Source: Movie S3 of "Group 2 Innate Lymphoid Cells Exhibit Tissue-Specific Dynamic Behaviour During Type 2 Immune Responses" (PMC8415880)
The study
The authors use intravital microscopy in anaesthetised CD2-GFP/IL-13-tdTomato double reporter mice to film group 2 innate lymphoid cells (ILC2s) and T cells in lymphoid organs and gut, with and without a type 2 immune stimulus.

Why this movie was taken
It covers a peripheral lymph node, the popliteal node. UV-inactivated Schistosoma mansoni eggs were injected into the left hind hock and PBS (control) into the right; both draining nodes were imaged 1 day later. Green is CD2-GFP (T cells). Red is IL-13-tdTomato; red cells without green are counted as ILC2s. Red lines are computed tracks of IL-13 cells, not structures. Labels read "PBS" and "Schisto". The file opens on PBS alone and ends with PBS (left) beside Schisto (right); how clips are arranged between is unsure. Imaging depth 40 µm, one stack every 40 s or less, playback 10 frames per second. Scale bar 50 µm. A clock is printed and may restart between clips.

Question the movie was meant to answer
How do IL-13 cells move in the popliteal node, and does this differ between PBS and egg injection?

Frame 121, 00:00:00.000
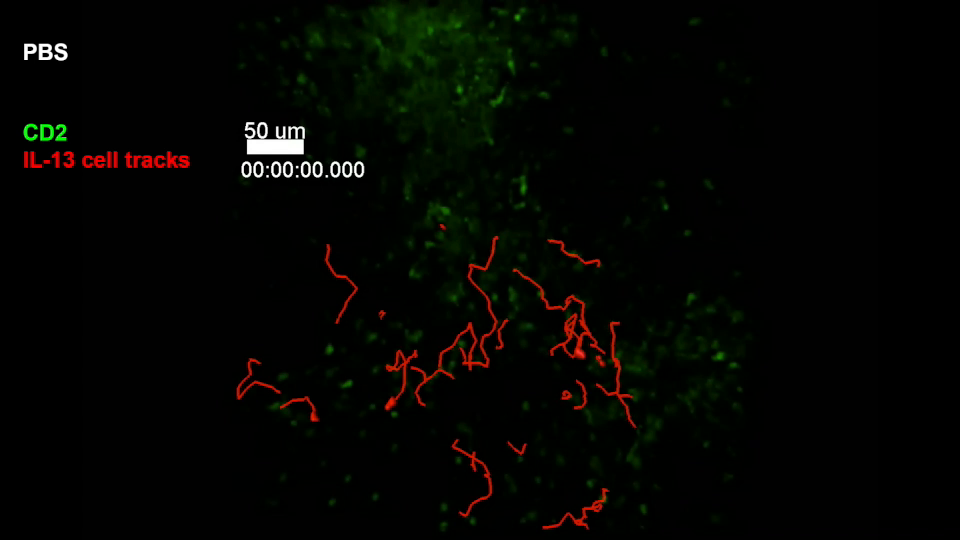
The popliteal node drains the hind foot, so whatever is injected in the hock reaches it through afferent lymph. Its T cells, reported by CD2-GFP, normally crawl along the stromal network in search of antigen on dendritic cells. ILC2s are far rarer; they lack antigen receptors and answer tissue alarm signals such as IL-33 with IL-13, whose gene activity the tdTomato reports. Schistosome eggs are a strong type 2 stimulus, and the comparison asks whether egg-derived signals change how IL-13 cells move within a day.

This is the PBS node, so it sets the baseline. IL-13-expressing cells are already present without eggs, as expected if some ILC2s hold the locus active at rest. T cells pack densely in one region, probably paracortex, and thin out elsewhere; most IL-13 tracks lie in that sparser territory, perhaps an interfollicular or medullary zone, though no marker here confirms it.

The tracks are already drawn at time zero, so they must preview paths not yet travelled. Several wind over 100 µm or more with sharp turns, while others stay within a few micrometres. That suggests resting IL-13 cells range from roaming to nearly arrested, without an obvious shared direction. Speed cannot be judged from one frame.

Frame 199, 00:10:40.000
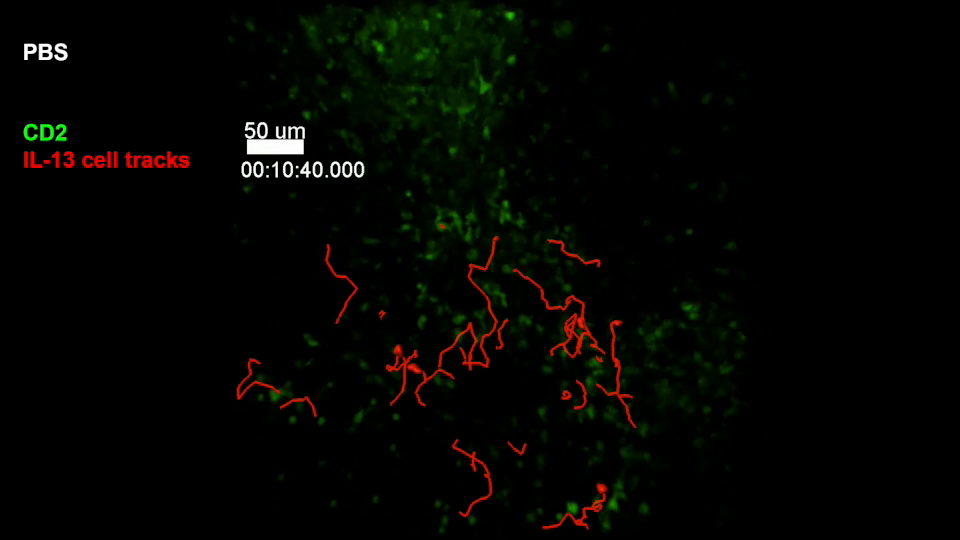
Resting IL-13 cells in the PBS node crawl in bouts rather than steadily. One cell stays put for about two and a half minutes, then covers roughly 50 µm by 10:40, about 6 µm/min as a minimum because only sampled positions are joined. A neighbour, visible from 2:00, travels about 35-40 µm. The pair head the same general way, broadly toward the denser T cell territory; they pass within about 12 µm of each other near 4:40 and then keep roughly 20 µm apart. Shared stromal fibres or a local cue could explain this, but two cells cannot establish chemotaxis.

A third cell elongates as it moves, shrinks to a faint spot by 8:00 and is gone by 8:40, while others appear at the ends of different tracks. Probably they cross the imaged depth, so cells are seen only for part of their journey. Not every cell roams: one beside the sparser T cells appears at 0:40 and stays within about 10 µm, changing its outline, until its signal fades around 7:20, so it dwells and probes locally.

The cells follow the pre-drawn paths, supporting the earlier preview reading. The T cell-rich region persists as its cells change position, consistent with ordinary surveillance, though individual T cells cannot be followed at this spacing.

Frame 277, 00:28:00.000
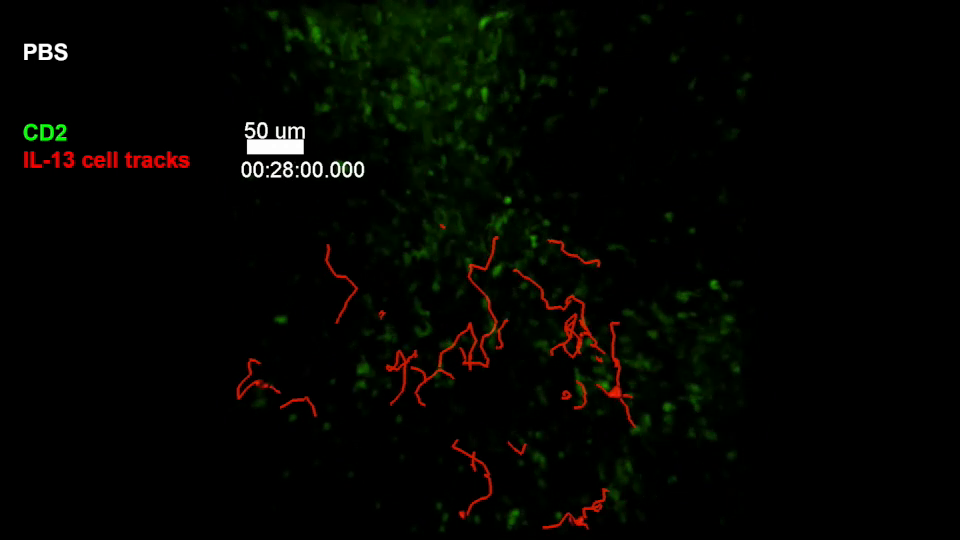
Resting IL-13 cells keep alternating between local dwelling and travel. The pair that had drawn together now converge: by 13:20 they form one curled, compact signal, which lingers while shrinking to about a single cell's size by 18:40. A body then moves off about 30 µm, reaches the end of its track by 22:00, and is lost only around 25:00. Such a pause could be a brief contact or a stop at a shared stromal or myeloid niche, though overlap in depth could look the same. The second cell's loss more likely means it left the imaged volume than that it switched off IL-13, since tdTomato protein is long-lived.

Another cell makes the switch from travel to dwelling in plain view. It crawls about 25 µm from 14:40 to 17:20, then stays within roughly 10 µm until 25:20. From 25:20 a cell enters at the far left and covers nearly 20 µm by 28:00, close to 7 µm/min. The lowest path has a cell about 30 µm from the position occupied at 10:40; if it is the same cell, its net advance is only about 2 µm/min. T cells keep rearranging within their stable dense territory.

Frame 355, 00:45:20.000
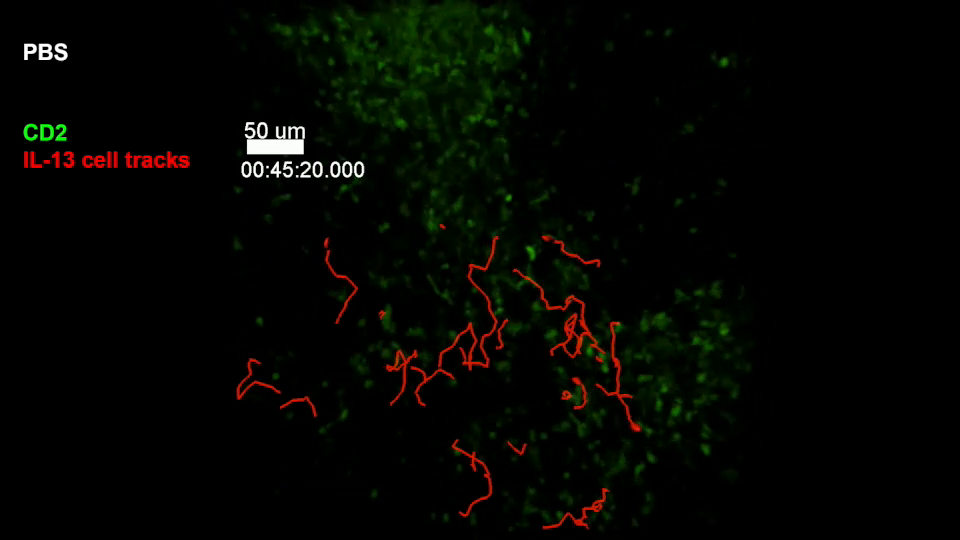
Resting IL-13 cells can also travel steadily, and neighbours take different routes at the same time. From 33:20 to 45:20 one cell advances about 50 µm along the uppermost right-hand track, toward the main T cell territory. On the opposite flank another covers nearly 70 µm net along a bent track that skirts that territory, though it is lost from view around 40:00. Over the same 12 minutes a third covers about 65 µm along the long track beside the smaller lateral T cell cluster, heading away from the main territory. All net about 4-6 µm/min. The far-left cell that entered earlier instead doubles back at about 33:00 and retreats along the other arm of a V-shaped path. Mixed headings and a reversal weaken the earlier hint of a shared cue and fit individual crawling, probably guided by local stroma.

Meanwhile a cell on a small looped track stays within a few micrometres from about 36:40 to 42:00, another clear case of dwelling. The cell at the track crossing at 28:00 moves about 15 µm sideways by 30:40, then is lost by 32:00, probably leaving the imaged depth. Both T cell territories persist, so this roaming occurs in a node with no visible large-scale reorganisation.

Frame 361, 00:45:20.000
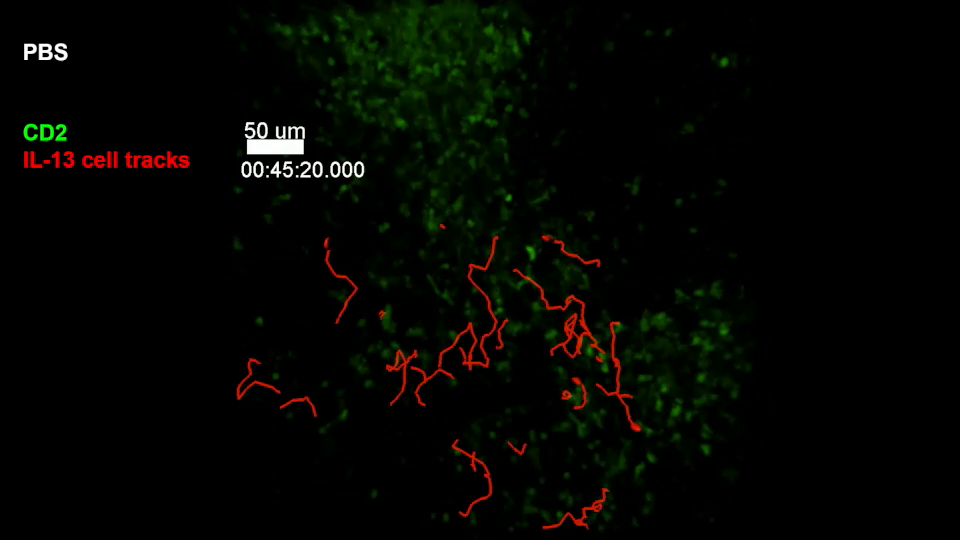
The node does not visibly change here because no biological time passes: the clock stays at 00:45:20 and even the normally restless T cells hold exactly the same positions. This is a held last time point, so the stillness says nothing about IL-13 cells or T cells arresting.

The three IL-13 cells that had been travelling along separate routes now sit at the far ends of their drawn tracks. Their paths probably stop because the recording stops, not because the cells reached a destination, so the full length of their journeys is unknown.

The PBS baseline is therefore a mixture of roaming and local dwelling, with net advances of about 2-7 µm/min, mostly outside the dense T cell territory. Whether egg-derived signals alter that mixture still needs the Schisto node.

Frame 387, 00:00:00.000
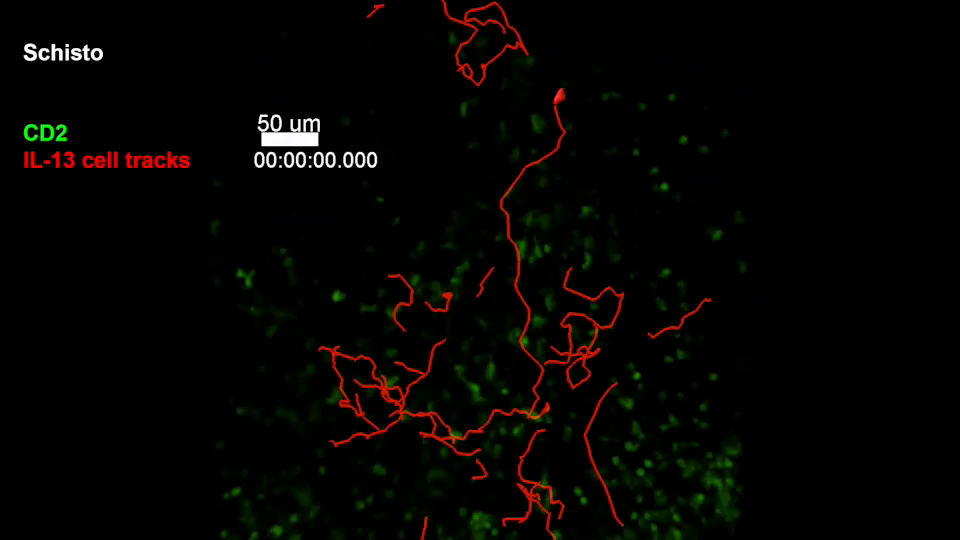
This is the egg-draining node, at time zero of its own recording, so the differences from the last frame are between two nodes, not a change in one. One day is early for naive T cells to become IL-13-producing Th2 cells, so the IL-13 cells here are probably still mostly ILC2s, perhaps receiving alarm signals such as IL-33 or cues from egg-exposed dendritic cells.

The previewed tracks suggest farther-ranging cells. An IL-13 cell sits at the upper end of a fairly straight path that runs nearly 300 µm through scattered T cells, longer than any PBS track. Persistent, directed crawling would produce such a path. Other paths knot within small areas, so local dwelling probably persists. Without this recording's duration, track length cannot be turned into speed.

T cells are sparser here, denser only toward the lower edge. That could simply be a different part of the node rather than an egg effect.

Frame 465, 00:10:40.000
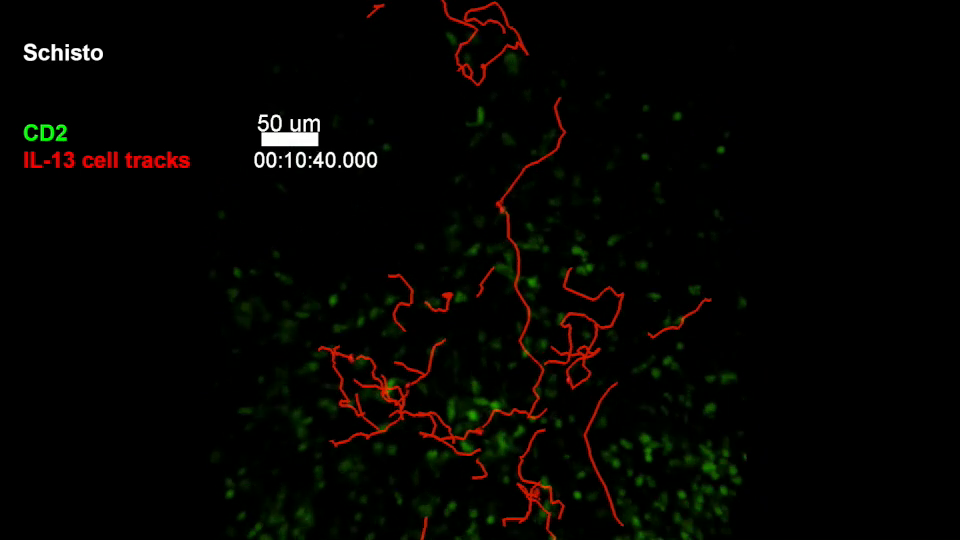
In the egg-draining node, at least one IL-13 cell migrates much faster and straighter than any I could follow in the PBS node. The cell on the long path advances about 110 µm net by 10:40, roughly 10 µm/min against 2-7 before. It keeps moving in every part of the interval without the PBS cells' pauses, elongates along its route by 4:40, and heads toward the denser T cells. That fits sustained polarity, with actin pushing at one front, perhaps maintained by alarm or chemokine signals raised by the eggs. Its signal shrinks to a small spot by 8:00, probably as most of the cell slips toward the edge of the imaged depth.

Other cells are slower, but some are still persistent. One starting near that path's far end moves sideways about 30 µm by 4:40 and about 65 µm by 10:40, at a PBS-like 6 µm/min but for a longer net distance than PBS cells covered in a similar time. Another, in the tangled tracks to the right, covers nearly 40 µm in its first five minutes, about 8 µm/min, before it is lost. IL-13 signal also lingers in the knotted left-hand tracks, so mobilisation is uneven. T cells keep shifting throughout.

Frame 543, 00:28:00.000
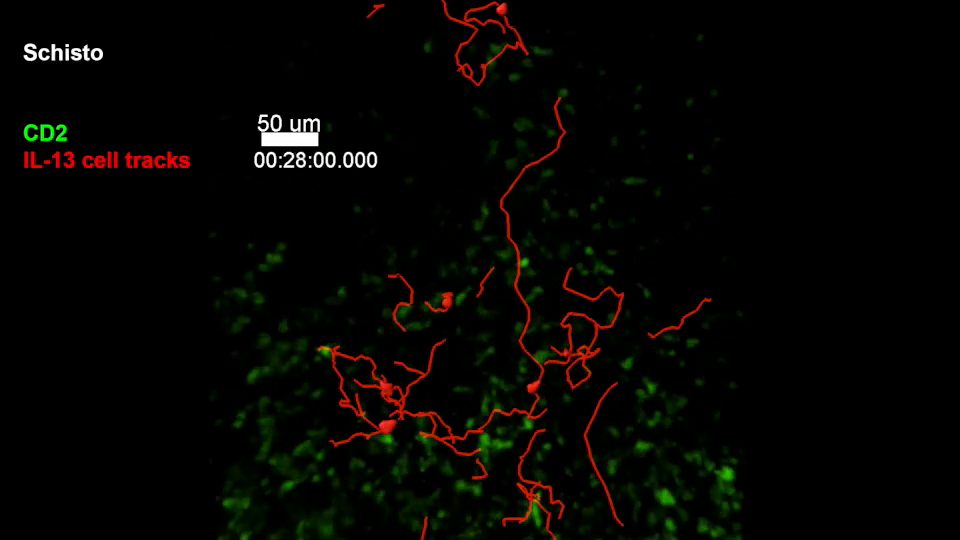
The fast IL-13 cell in the egg-draining node keeps its polarity for nearly half an hour: it advances another 160 µm or so by 28:00, still averaging 9-10 µm/min. At 16:00 it is teardrop-shaped, with a broad leading end and a narrow rear, consistent with actin pushing in front and myosin retracting behind. From about 22:00 it slows to roughly 6-8 µm/min as it nears denser T cells, perhaps because of crowding or a local cue. Its body is full-sized again by 13:20, so its earlier shrinkage did not mean it was leaving the imaged depth for good.

Fast or far-ranging crawling is not unique to it. The sideways-moving cell pauses briefly around 11:00, then carries on until 18:00, ending about 115 µm from its start at about 6 µm/min net. Beside the denser T cells, another IL-13 body runs about 45 µm to the end of a smooth path between 15:20 and 18:40, roughly 14 µm/min; whether it is the cell glimpsed at the path's other end by 5:20 is unsure. In the knotted left-hand tracks, one cell stays largely local from 19:20 while a neighbour creeps away, so dwelling persists. CD2-GFP comes to overlap the left end of this network, but the IL-13 body that had left that end showed no clear CD2-GFP, so this is probably a T cell near the drawn line.

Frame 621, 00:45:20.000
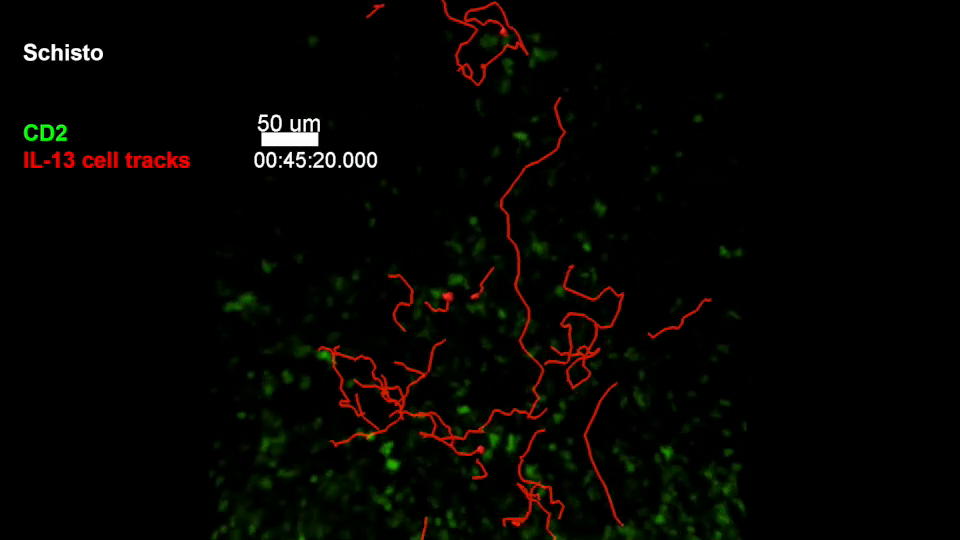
IL-13 cells in the egg-draining node continue to show a wide range of motility, from dwelling to brisk travel. The long-path cell is last seen, faintly, at 30:40, about 280 µm from its start; whether it stopped near the denser T cells or left the imaged depth is unknown. In the knotted left-hand tracks, the creeping neighbour advances about 50 µm by 39:20, about 4 µm/min and within the PBS range, lingers at its track's end until 42:00, then disappears, probably in depth. To the right, a cell that appears at 31:20 covers about 60 µm by 40:40 at 6-7 µm/min. Among the denser T cells, another moves about 33 µm between 42:00 and 45:20, about 10 µm/min. A central IL-13 cell stays within about 10 µm from 28:00 to 45:20 while changing shape, so it probes locally without travelling, perhaps held by a stromal or dendritic cell contact.

This recording has now covered the same 45 minutes as PBS, so the roughly 300 µm path reflects real extra displacement. Brisk travel by other cells suggests that the difference from PBS is not confined to one runner, though some cells still dwell and only one node is shown. A CD2-GFP spot persists at the left end of the network without a distinct tdTomato body, favouring a nearby T cell there.

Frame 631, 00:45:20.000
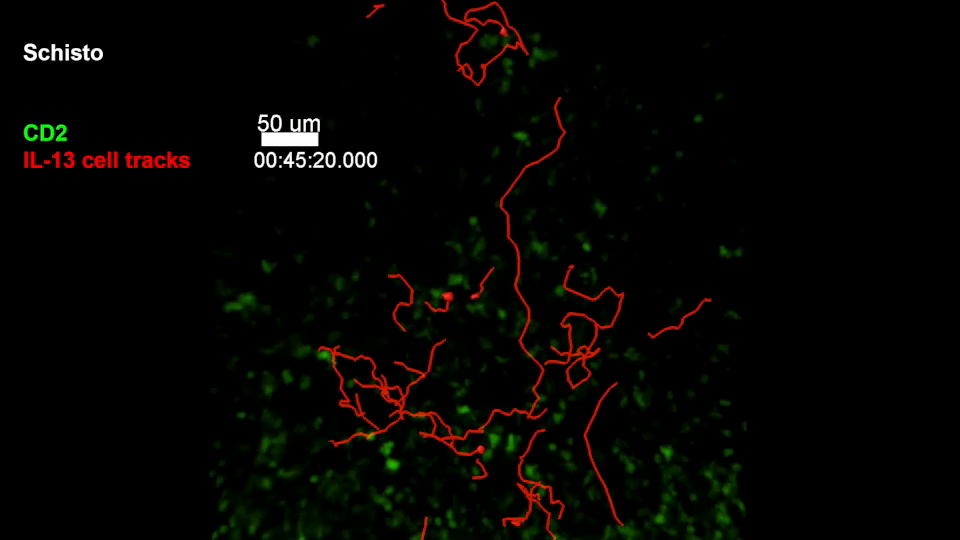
The egg-draining node shows no new behaviour because its recording has ended: the clock holds at 00:45:20, and T cells and IL-13 cells alike keep identical positions and shapes. As with the PBS hold, this stillness is not arrest.

About seven IL-13 cell bodies remain, including the central dweller, its close neighbour, one in the uppermost looping path and the brisk cell among the denser T cells. Several sit at track ends, so their paths were probably cut short by the end of filming. Most other tracks, including the long one, have no visible cell, so those cells were lost earlier, probably in depth. The fast cell's roughly 300 µm is therefore a minimum, and one cell re-entering the volume could be counted as several tracks.

So far, egg exposure coincides with a broader, faster range of movement: one very long run, other brisk or far-ranging travellers, and cells that still crawl or dwell much as in PBS. Differences in the region sampled could also contribute.

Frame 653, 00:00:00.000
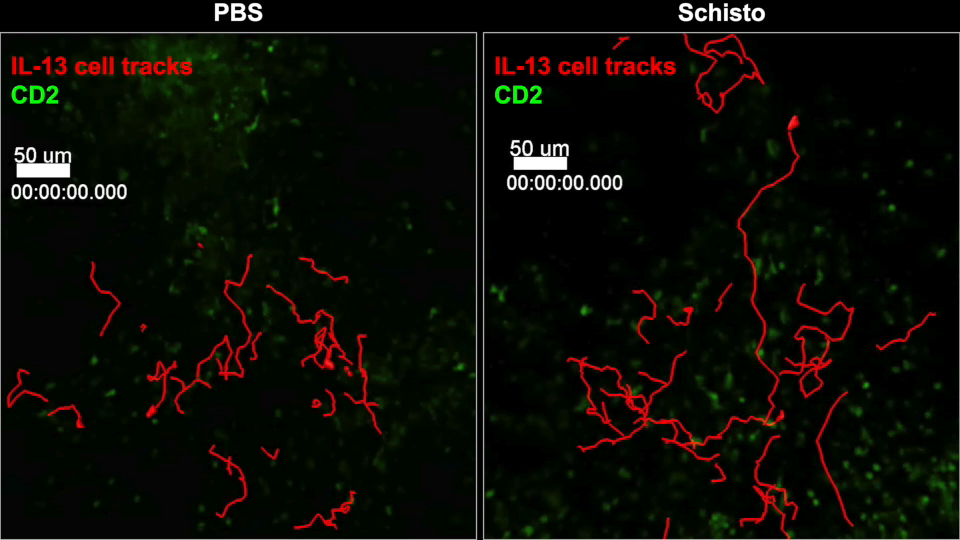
Both nodes are back at time zero of what appear to be the same recordings, since the egg-draining node's track pattern is unchanged and the fast IL-13 cell is again at the upper end of its path. No new biological time separates this frame from the last, so this is a comparison, not a fresh response or an independent replicate.

At nearly matched scale, the difference lies mainly in reach. One egg-node path extends almost 300 µm, whereas PBS paths are shorter and more broken by turns. Yet both nodes also contain compact, tangled paths, and their track numbers look broadly similar. Eggs have therefore not obviously caused a large local build-up of IL-13 cells by one day, though tracks are not cell counts.

IL-13 paths in the egg node run among scattered T cells, while most PBS paths lie below the dense T cell area. Greater mixing could bring ILC2s and T cells closer, but may simply reflect the region sampled.

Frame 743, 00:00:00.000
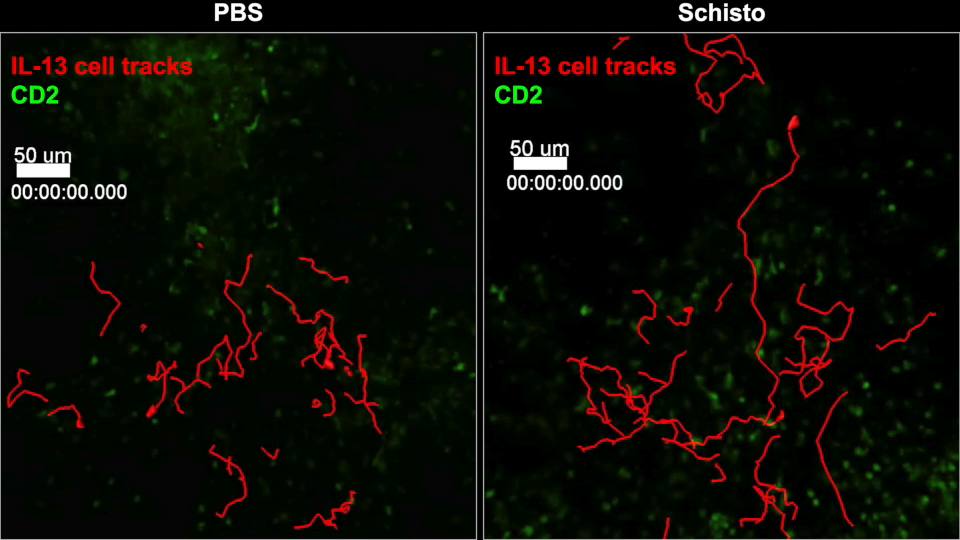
Neither node changes here because no biological time passes: both clocks stay at 00:00:00, and T cells and IL-13 cells keep the same positions and shapes, including the fast cell waiting at the start of its path. The stillness is a held opening frame, so it says nothing about arrest in either node.

Seen as complete paths, the egg node holds more than one long, smooth route. Besides the roughly 300 µm path, one beside the denser T cells runs about 145 µm with a single broad bend, unlike the short zigzags of most PBS paths. An IL-13 body was followed quickly over its last third, so at least that stretch reflects fast, polarised crawling; the rest was mostly travelled out of sight. The route of the sideways mover runs more than 110 µm as well. Egg exposure therefore looks less like a single-cell effect, although compact, looping paths nearby still argue against uniform mobilisation.

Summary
T cells patrol the popliteal node along stromal networks, while rarer IL-13-expressing cells, probably mostly ILC2s, are thought to respond to tissue alarm signals. In the PBS node, IL-13 cells alternate between travel and dwelling. One waits over two minutes, then crawls roughly 50 µm by 10:40; it and a neighbour share one compact signal from 13:20, and one body remains nearby until about 25:00. Others take different routes from 33:20 to 45:20, and one dweller holds its place from 0:40 to 7:20. Net advances are about 2-7 µm/min, mostly outside the dense T cell territory.

In the egg-draining node, one IL-13 cell advances about 110 µm by 10:40 and another 160 µm by 28:00, at 9-10 µm/min, slowing near denser T cells before it is last seen at 30:40. It is not alone: another travels about 115 µm net in 18 minutes, one runs about 45 µm at roughly 14 µm/min from 15:20, and one moves at about 10 µm/min near the end. Others keep PBS-like speeds, and a central one dwells from 28:00 to 45:20. T cells keep rearranging in both nodes. The final side-by-side view compares opening frames and adds no new biological time.

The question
Largely, for these two nodes. IL-13 cells in both mix winding travel with local dwelling, but those in the egg node tend to go faster, straighter and farther. Across the stretches that could be followed (18 PBS, 22 egg), median speed over about two minutes is 5.5 µm/min in PBS and 7.2 in the egg node, or 6.7 without the fastest cell; net distance over path length is about 0.6 against 0.8 (0.74 without that cell). The Schisto clip to 30:40 shows the long run, and the paired frame shows its roughly 300 µm path against shorter, more broken PBS paths. The number of IL-13 bodies visible at once is similar, about five, so movement changes without an obvious local build-up. This does not prove an egg effect: there is one node per condition, one cell can give several stretches, cells leave the imaged depth, and the regions differ in T cell density. Three-dimensional speeds and turning angles across several mice are needed.

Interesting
1. The fastest egg-node cells may be in a distinct motile state. The long runner moves at about the speed of T cells in the paracortex, which average more than 10 µm/min in other work (PMC4865483). Speed and persistence are well supported; identity and link to eggs are not. Photoconverting fast and slow IL-13 cells, then profiling them, would test this; blocking IL-33 or chemokine receptors would test the cue.

2. The central egg-node cell changes shape within about 10 µm for 17 minutes, perhaps probing a dendritic or stromal partner. Dwelling is fairly certain; contact is a guess. PBS cells dwell too, so pausing is not specific to eggs. Imaging with CD11c or stromal reporters, or breaking adhesion with integrin blockade, would test it.

3. IL-13 paths mostly avoid dense T cells in the PBS node but run among scattered T cells in the egg node. ILCs in other lymph nodes lie in interfollicular regions (PMC8075955), which could fit the PBS pattern. Eggs might bring ILC2s and T cells together, but confidence is low because different regions may have been sampled. Whole-node cleared imaging with B cell, T cell and lymphatic markers would map their positions.

